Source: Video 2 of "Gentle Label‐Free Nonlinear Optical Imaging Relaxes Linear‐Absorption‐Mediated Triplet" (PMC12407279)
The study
The authors scan unlabelled cells and tissues with near-infrared femtosecond laser pulses, collect several intrinsic optical signals at once, and ask whether and how the imaging light itself affects the sample.

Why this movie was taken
It is one of the time-lapse recordings of different sample types under repeated scanning. Fresh kidney tissue from a C57BL/6J mouse is imaged ex vivo, with no dye or specific preparation, on the eSLAM microscope (1110 nm excitation, 60 fs pulses, 5 MHz). The same laser pulses both illuminate the sample and produce the image. Four channels are acquired together; colours given in the paper are cyan for three-photon autofluorescence (417–477 nm), yellow for two-photon autofluorescence (593–643 nm), green for second-harmonic and magenta for third-harmonic generation. Spots bright in several channels look whitish. Single panel; frame rate 0.56 Hz, printed clock from 0.0 to 86.4 s. No scale bar in the frames; laser power for this movie is not stated.

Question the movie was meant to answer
Do the intrinsic signals of the tissue change during repeated scanning, and if so where, when and in which colours?

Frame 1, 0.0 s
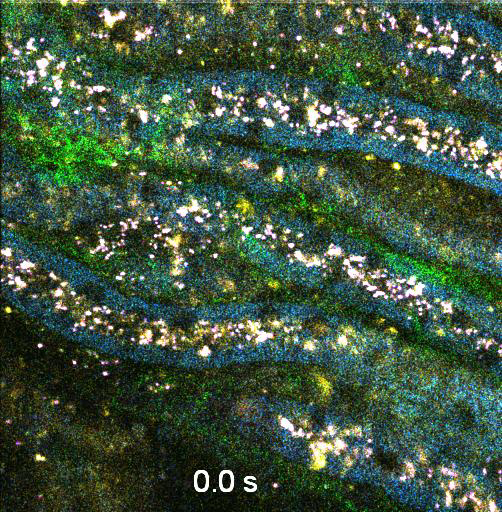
Fresh mouse kidney is packed with tubules, each a single layer of epithelial cells around a lumen, separated by thin interstitium with capillaries and sparse collagen. Proximal tubule cells reabsorb most of the filtrate; they crowd mitochondria toward their basal side to power sodium pumps, and keep endosomes and lysosomes nearer the lumen to digest filtered protein.

Several tubules are cut lengthwise here. Their outer, basal cytoplasm glows evenly in three-photon autofluorescence, most likely mitochondrial NAD(P)H, while granules crowd along the tubule axis where the two epithelial walls face each other. The granules are bright in several channels at once, which fits lysosomes loaded with lipofuscin-like residue, perhaps with lipid adding third-harmonic signal; the lumen itself is hard to make out and may be collapsed, since excised tissue has lost filtration pressure. Second-harmonic signal marks fibrillar collagen in strands and one broader patch between tubules, and isolated spots rich in two-photon autofluorescence there may be interstitial cells.

The tissue is cut off from blood flow, but its tubule walls look continuous and no focal lesion is evident. This is the baseline for asking whether repeated pulses alter metabolism, pigment or structure, and whether strongly absorbing granules respond first.

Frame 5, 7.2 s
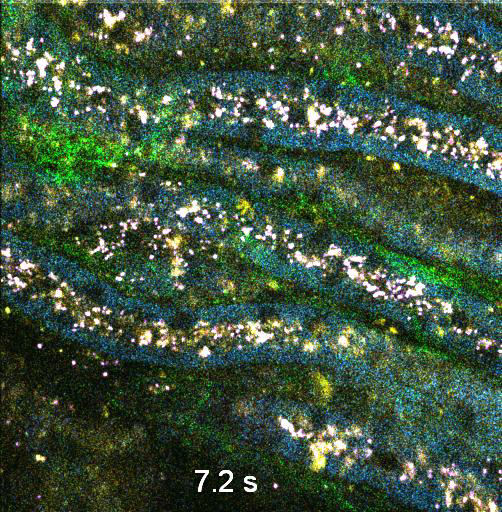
The tubule structure holds steady through these first few scans, but the basal cytoplasm already begins to lose three-photon autofluorescence. The signal falls by about 5% along the tubule walls, scan after scan in one direction, while collagen second harmonic does not fall. If the source is mainly mitochondrial NAD(P)H, the pulses are probably bleaching or oxidizing a small part of the pool. A slight focus shift could contribute, although equal blurring should also have dimmed the collagen. Oxygen lack alone would be expected to push NAD(P)H up, not down.

The granules along the tubule axes keep their positions, grouping and multichannel brightness. That fits dense, long-lived lysosomal residue, which would hardly travel in seven seconds, although stillness alone cannot show whether the cells are alive. These granules are plausible first sites of light damage, yet none visibly swells, bursts or seeds a spreading glow. The collagen keeps its fibrillar pattern, so the only response so far is a mild, diffuse loss.

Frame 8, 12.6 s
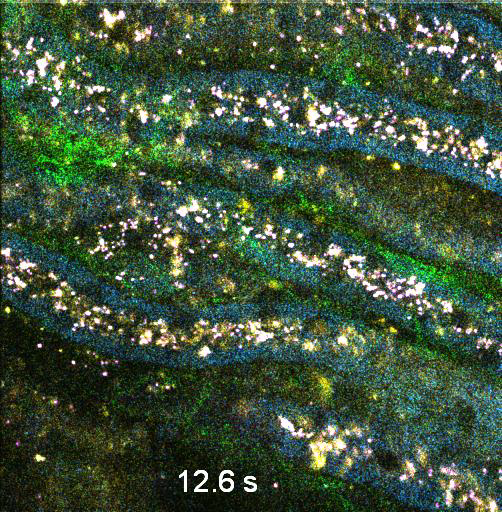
The tubule epithelium is losing diffuse three-photon autofluorescence more clearly after about eight scans. The basal cytoplasm is now about a tenth dimmer than at the start, whereas the collagen strand and broader patch have lost next to no second harmonic and diffuse two-photon autofluorescence only about 2%. That ranking fits bleaching or oxidation of a mainly NAD(P)H pool better than a general fall in excitation, though a small change in depth could add to it.

The granules facing the tubule axes keep their individual positions and groupings, even in the dense row beside the brightest collagen strand. Many look slightly less filled in, as mild bleaching would produce, and none swells, disperses or gains a halo of new fluorescence. The tubule borders do not move by more than a barely detectable drift, and the interstitial spots rich in two-photon autofluorescence are nearly steady. This argues against marked heating, shrinkage or fibril denaturation at this dose, so any effect is probably still molecular.

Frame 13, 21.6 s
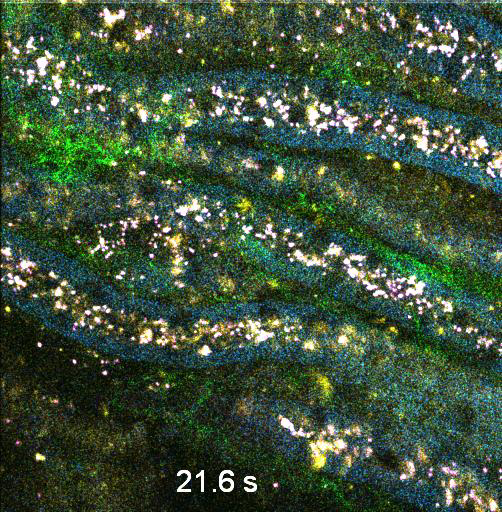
The kidney tissue produces its first discrete response in this interval: a small body beside a granule at the edge of the tubule neighbouring the upper one starts to glow. The gain appears from about 16 s and is clear by 21.6 s. It comes first as three-photon autofluorescence, with little extra two-photon signal, and the adjoining granule does not change. New short-wavelength fluorophores forming in one light-absorbing particle would explain this; NAD(P)H would be expected to brighten diffuse cytoplasm instead. In other tissues, scan-induced fluorescence is likewise punctate and photochemical rather than a cell's metabolic response (PMC4208781).

The basal cytoplasm moves the opposite way, having lost about 14% of its three-photon autofluorescence, with most of that loss in the first 15 s. Collagen second harmonic is only about 4% lower and keeps its pattern, so its fibrils probably remain ordered. Other granule clusters and tubule borders stay in place. A local threshold has therefore been crossed at one site while the surrounding tissue only dims.

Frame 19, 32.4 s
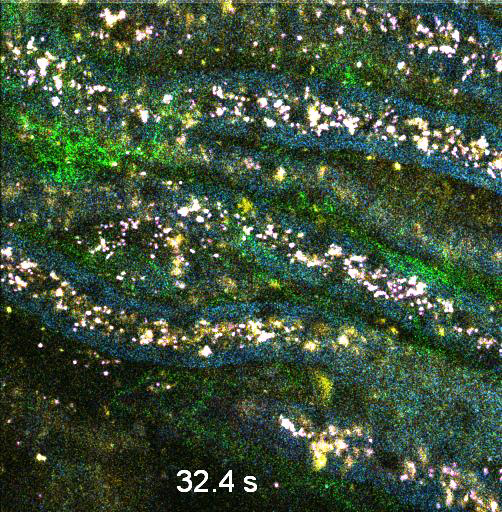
The first reacting body, at the edge of the tubule next to the upper one, now grows from a faint three-photon spot into a large saturated one and visually fuses with the granule beside it. The rise is steep between 23 and 29 s and then levels off at the detection limit. Two-photon autofluorescence follows the three-photon signal by a few scans, so the emission broadens across the spectrum, as expected if pulses keep converting residue into a mixture of fluorescent products. Saturation hides whether the body itself has enlarged.

Almost all other granules keep their places and brightness, so the response is still a single focus rather than a property of the tubule. The basal cytoplasm's three-photon loss slows to a plateau, about 16% below the start, which suits an easily bleached fraction being used up. Diffuse two-photon autofluorescence has fallen only a few per cent. Collagen keeps its second-harmonic pattern and tubule borders hold, so neither bulk heating nor contraction is evident.

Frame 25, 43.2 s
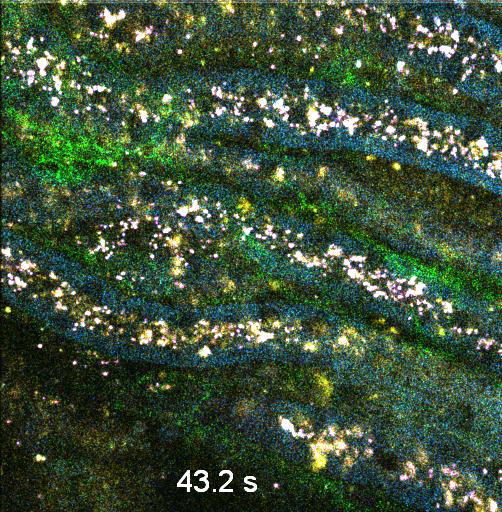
The light response is recruiting further isolated granules. The body that reacted first roughly doubles its saturated area, and a small granule in the strip between the upper tubule and its neighbour brightens steadily from about 36 s. A second body in that strip, a granule in the compact group of the upper tubule and one in the neighbouring tubule begin to rise by 41 to 43 s. Positions are unchanged, so each site seems to cross its own threshold rather than being lit by spread from the first.

The basal three-photon autofluorescence stays on its lowered plateau. A mostly mitochondrial NAD(P)H pool is therefore neither recovering nor supplying the new signal, although opposing effects of oxygen lack and light-driven oxidation could cancel.

The interstitial spots rich in two-photon autofluorescence waver with small focus shifts but show no clear trend in this interval, and the collagen patch and strand keep their second harmonic. The dense granule rows beside the collagen and in the lower tubule remain unreactive. Saturation could hide modest gain or loss in granule cores.

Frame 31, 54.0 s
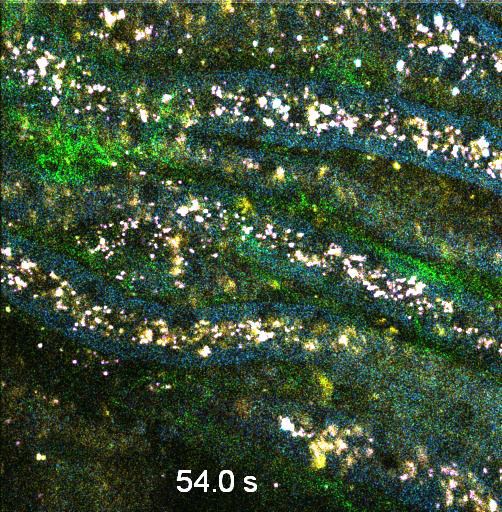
The granule response has become multifocal. Within the upper tubule and its neighbour, several granules grow whiter and fuller over successive scans; one body in the neighbouring tubule nearly doubles its saturated area between 47 and 50 s. A row of small bodies between these tubules brightens strongly, and several gain three-photon autofluorescence before two-photon. A granule near the tip of the lower granule cluster takes on the same tint. The gains persist and positions hold, so flicker or movement explains them poorly. A slight depth shift could brighten some granules, but would less readily change their spectral balance.

Light absorbed by lipofuscin-like residue is probably oxidizing or cross-linking it into new, shorter-wavelength fluorophores. NAD(P)H is an unlikely source, because the basal, mitochondria-rich cytoplasm has dimmed rather than risen. Most other granules look unchanged, suggesting that pigment load or local dose sets sensitivity. Collagen keeps its second-harmonic pattern and tubule borders hold, so there is no sign of bulk heating.

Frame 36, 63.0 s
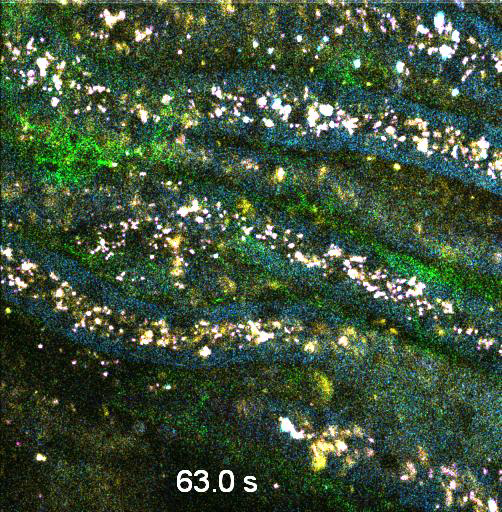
The granule response keeps building at the sites already lit and reaches a few more. In the upper tubule, a few granules become fuller and whiter. In the neighbouring tubule and at the tip of the lower cluster, several take on a stronger three-photon autofluorescence tint, and a small spot below the lower tubule starts to turn the same way. Most gains hold from scan to scan, although one granule farther along the upper tubule brightens and then falls back. Most granules beside them barely change, which a focus shift would hardly produce.

This selectivity suggests that a granule's pigment load or earlier oxidation sets its threshold. Photoproducts may absorb more light and so speed further conversion, but that feedback is a guess. Saturation could make the bright cores look larger without true swelling.

Two faint patches, one next to the first reacting body and one just below the lower tubule, also gain a weak three-photon-rich signal; what they are is unclear. Basal three-photon signal shows no matching rise, which argues against a tissue-wide NAD(P)H change. Collagen second harmonic and tubule borders hold, so the damage, if it is damage, remains local.

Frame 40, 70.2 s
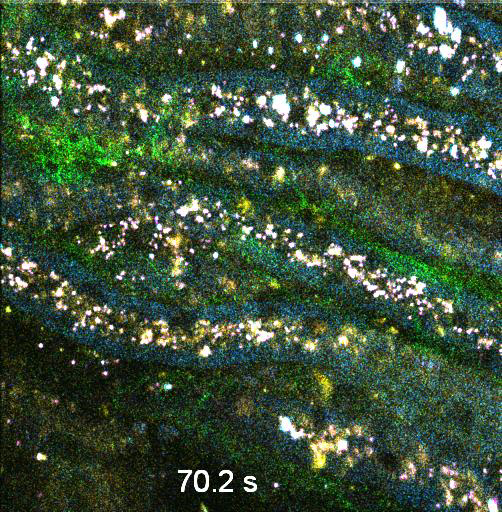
The light response accelerates abruptly in some granules while new ones join. In the upper tubule, a compact group with a three-photon tint fills into one large, saturated patch, mostly between 64.8 and 66.6 s when its bright area grows by over a third, and it stays that way. A granule cluster in the neighbouring tubule elongates and merges over the same scans. A second granule in the lower cluster brightens from about 68 s, the small spot below the lower tubule becomes clearly three-photon-rich, and small bodies in the otherwise unreactive middle tubule start to rise.

A faster rise after a slow build-up fits the feedback I guessed at, with photoproducts absorbing more light and converting more residue, perhaps now reaching material around the granule. Saturated glow could still make the patches look larger than the altered material, so rupture or bubble formation is unproven.

The faint three-photon-rich patches beside the first reacting body and below the lower tubule strengthen too. Most other granules barely change, and collagen second harmonic and the lowered basal autofluorescence hold steady, so I see no sign of tissue-wide metabolic change or heating.

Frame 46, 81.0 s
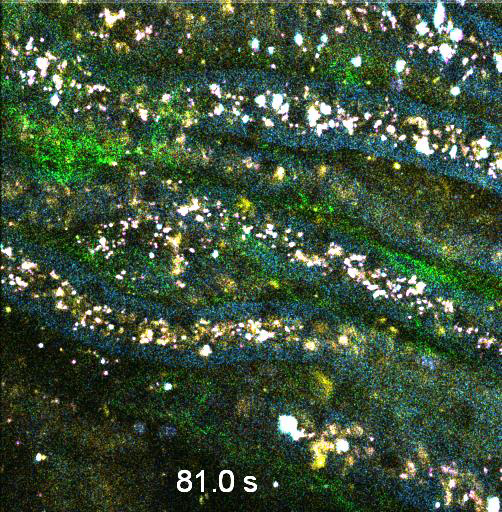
The light response is now recruiting more granules and reshaping some of them. In the upper tubule, the granule beside the large patch enlarges from about 72 s, and another group farther along fills in from about 75 s and is broad and saturated by 81 s. The large patch itself shrinks by about a fifth and partly separates. The tip of the lower cluster swells suddenly just after 70.2 s, by about a third within one scan, and then keeps a thicker, three-photon-rich body. In the neighbouring tubule, the long merged body breaks apart at about 75.6 s and begins to rejoin by 81 s, while smaller bodies beside it become rounder and brighter. Such abrupt rounding and separation suggest local softening, fusion or small bubbles, beyond photochemistry alone, though saturation obscures true boundaries.

Two faint round patches in the interstitium below the lower tubule, perhaps nuclei or interstitial cells, gain a three-photon-rich signal. This could be an early cellular response or the same photochemistry in weakly absorbing material. Most tubule cytoplasm and collagen second harmonic remain stable, so injury is still multifocal rather than tissue-wide.

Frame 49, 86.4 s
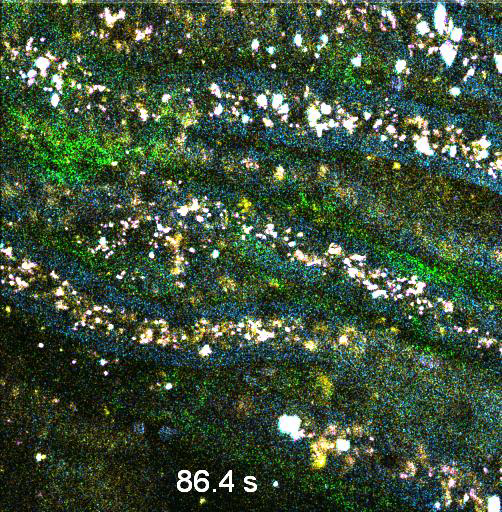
The light response keeps remodelling granules that had already reacted and still adds a few isolated bodies. At the tip of the lower cluster, the large granule fills out and rounds further, mainly after 82.8 s. In the tubule next to the upper one, the merged body that had broken apart is large again, and a body below it grows into a broad spindle, mostly by 84.6 s. Small bodies in the middle tubule and below the lower one still brighten. Continued photochemical conversion with local softening or merging would fit; small bubbles remain possible, since saturation hides the true boundaries. The large upper-tubule patch dims further, so gain and partial loss coexist.

The faint round patches below the lower tubule keep their three-photon-rich signal, but their identity remains unproven. Collagen second harmonic persists, and basal three-photon autofluorescence remains, almost a fifth below its starting level; the final scan is grainier, so small diffuse differences there mean little.

Over the whole recording, diffuse three-photon signal faded first, one body lit up from about 16 to 22 s, others joined from about 36 s, and growth became abrupt after 65 s. This is consistent with cumulative absorption crossing local thresholds. Without a lower-power or unscanned control, that dose dependence remains an inference.

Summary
Kidney tubule epithelium reabsorbs filtrate using energy from basally crowded mitochondria and digests filtered protein in lysosomes nearer the lumen. Here the basal cytoplasm emits three-photon autofluorescence, probably largely NAD(P)H. Axial granules, probably lysosomes with lipofuscin-like residue, are bright in several channels, and interstitial collagen gives second harmonic. Two opposite responses occur. Basal three-photon autofluorescence falls by about a tenth within 13 s and by about 15% at 27 s, then levels off and ends 16 to 20% down. Against this, single bodies light up. The first, at the edge of the tubule next to the upper one, appears from about 16 to 22 s and saturates by 30 s; others follow from about 36 s, and several jump abruptly after 65 s. By 86.4 s about one in eight of the granules bright at the start has clearly enlarged its bright area, and some are large rounded or spindle-shaped bodies, while the large upper-tubule patch has partly faded and separated. Absorbed light probably converted residue into new fluorophores and later disrupted some granules. Tubule borders and the collagen pattern persisted.

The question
Yes, the intrinsic signals change. Diffuse three-photon autofluorescence (cyan) in tubule walls fades from the first scans, faster than collagen second harmonic (green) or diffuse and interstitial two-photon autofluorescence (yellow), which lose only about 4 to 8%. Selected granules and small bodies do the reverse: in those dim enough not to saturate, three-photon signal usually rises first and two-photon follows, so they turn white. Third harmonic (magenta) cannot be ranked in the overlay. The gains start at about 16 to 22 s, are multifocal by 54 s and strongest at 86.4 s. The cause is answered only partly. Delayed, selective, growing signals fit cumulative light exposure, and in brain and other tissues scan-induced fluorescence is punctate, depends on the number of scans and laser power, and appears even in frozen sections, so it needs no living metabolism (PMC4208781). A companion recording of hamster kidney cells also develops isolated white bodies under repeated scanning. But no unscanned or lower-power kidney control is shown, so tissue ageing, and for the diffuse loss a small focus shift, could contribute.

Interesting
1. Granules differ in sensitivity by place. Those in the upper tubules, the strip between them and the lower cluster react, while the dense rows beside the collagen strand and in the lower tubule barely change. Segment identity, pigment, iron or lipid could set sensitivity. The pattern is clear, its cause uncertain, since local light dose may vary. Test with segment and lysosome markers, iron staining and repeated scans after moving the field.

2. Some granules enlarge by a third or more within one or two scans, round up, or break apart after brightening. This could mean membrane rupture, fusion or small bubbles; no dark cavity is seen. I am confident of the apparent change in shape, but not its mechanism, because of saturation. Test with unsaturated imaging, galectin-3 recruitment and electron microscopy of the same field.

3. Faint patches below the lower tubule and beside the first reacting body gain a three-photon-rich signal, some from about 40 s and others after 65 s, while nearby tissue does not. They might be nuclei or interstitial cells. I am confident of the gain but not of what they are. Test with nuclear and cell-death stains added after scanning, spectral and lifetime measurements, and unscanned neighbouring tissue.

